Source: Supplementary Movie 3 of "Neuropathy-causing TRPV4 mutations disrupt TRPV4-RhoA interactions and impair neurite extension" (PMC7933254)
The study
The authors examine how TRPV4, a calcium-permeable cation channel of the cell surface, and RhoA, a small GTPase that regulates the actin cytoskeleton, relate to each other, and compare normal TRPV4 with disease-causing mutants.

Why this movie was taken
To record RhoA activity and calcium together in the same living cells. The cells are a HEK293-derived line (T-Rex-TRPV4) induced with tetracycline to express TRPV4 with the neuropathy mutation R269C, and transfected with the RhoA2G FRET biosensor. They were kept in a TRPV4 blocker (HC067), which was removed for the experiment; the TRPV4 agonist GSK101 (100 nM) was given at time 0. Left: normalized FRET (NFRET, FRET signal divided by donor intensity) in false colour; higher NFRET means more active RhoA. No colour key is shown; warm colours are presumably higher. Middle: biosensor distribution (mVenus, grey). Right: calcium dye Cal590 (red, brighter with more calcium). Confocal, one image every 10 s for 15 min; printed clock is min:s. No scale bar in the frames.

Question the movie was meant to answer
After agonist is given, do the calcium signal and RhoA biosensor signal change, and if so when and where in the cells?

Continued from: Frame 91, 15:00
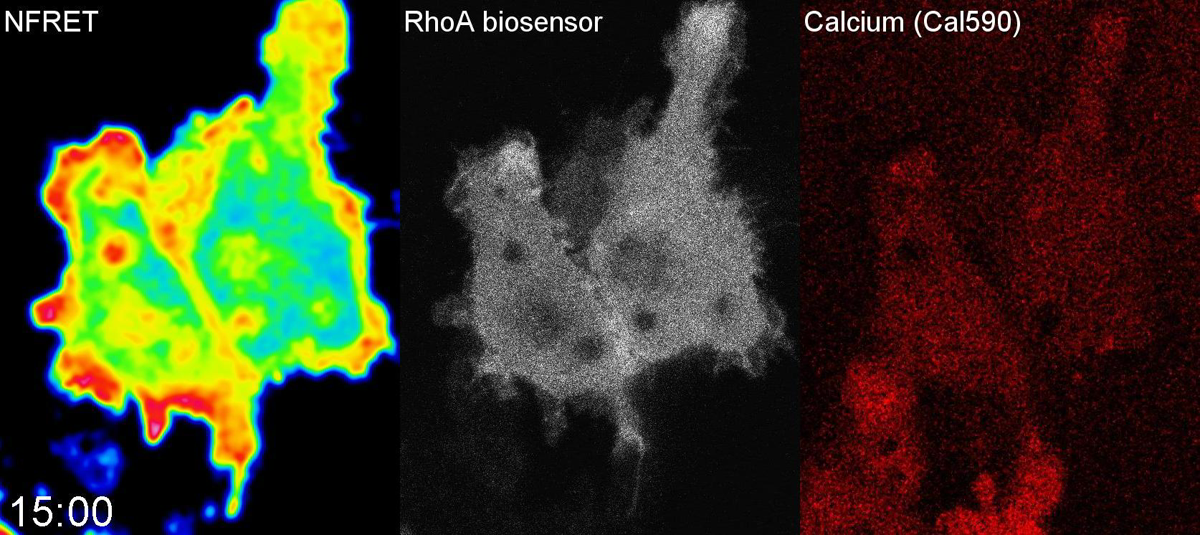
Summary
TRPV4-R269C can admit calcium when agonist opens it. RhoA, loaded with GTP by GEFs and switched off by GAPs, drives actin assembly and contraction. For about eight minutes after GSK101, the two main cells spread and ruffled without a clear calcium rise or cell-wide RhoA change. Neighbours responded earlier: one at the field's edge brightened in Cal590 from about 04:00, others below from 07:00–07:40. The left-hand cell followed from about 08:30, climbed steeply from 09:20, peaked near 10:20 and fell by 12:50 to a plateau still above its earlier level. Its RhoA activity began rising around 09:50, was broadly raised by 11:40, stayed high at 12:50, and partly receded from the body by 14:00 while margins stayed high. The adjoining cell, with only a modest calcium rise, kept broad low-NFRET areas. This order fits calcium entry promoting RhoA activation, possibly through calcium-responsive GEFs; release of RhoA from the channel is less likely, because R269C disrupts their binding (PMC10290081). The left-hand cell's lower margin drew up slightly and its tail withdrew, but neither main body contracted strongly.

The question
Partly answered. Both signals change in the left-hand cell, but late: calcium rises through the body and extension (09:20, peak near 10:20), and NFRET follows by roughly half a minute at onset and about a minute at half-rise, across body and margins (11:40, 12:50). NFRET appears smoothed in time, so the delay is approximate. NFRET stays high past the calcium peak, and both signals fall back only partly by 15:00. The adjoining cell shows little calcium change and no comparable NFRET rise. Other cells show strong calcium responses but carry too little sensor to judge. Sensor fades similarly in both main cells, so dimming does not explain their difference. One informative cell, unreliable ratios where sensor is sparse, and no calcium-free, blocker or wild-type control in this recording leave causation unproven.

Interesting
First, calcium rises cell by cell, minutes apart (about 04:00 to 10:00), and stops at the contact between the main cells. Channel expression or blocker loss may set each cell's threshold. The staggering is clear, the cause uncertain. Measure tagged TRPV4 per cell, vary washout, and block gap junctions.

Second, the main cells ruffle by about 02:40, before their detectable calcium. It could reflect calcium below the dye's detection, Rac activity after washout, or ordinary motility; in fibroblasts TRPV4 agonist increases lamellipodia within five minutes (PMC11974816). The order is fairly clear, the cause is not. Record before agonist, add vehicle, and use a Rac sensor with a membrane-targeted calcium indicator.

Third, the left-hand cell's upper vacuole grows before its calcium rise, then shrinks to about half its area between 09:20 and 12:00, while the neighbour's vacuoles do not. The shrinkage is fairly clear; vacuole emptying, volume change or contraction could explain it, and focus drift is less likely but not excluded. Both nuclei also stand out less from the cytoplasm late on, so that change is not specific to the responding cell. Z-stacks with a volume dye, a nuclear marker and dextran would distinguish these.

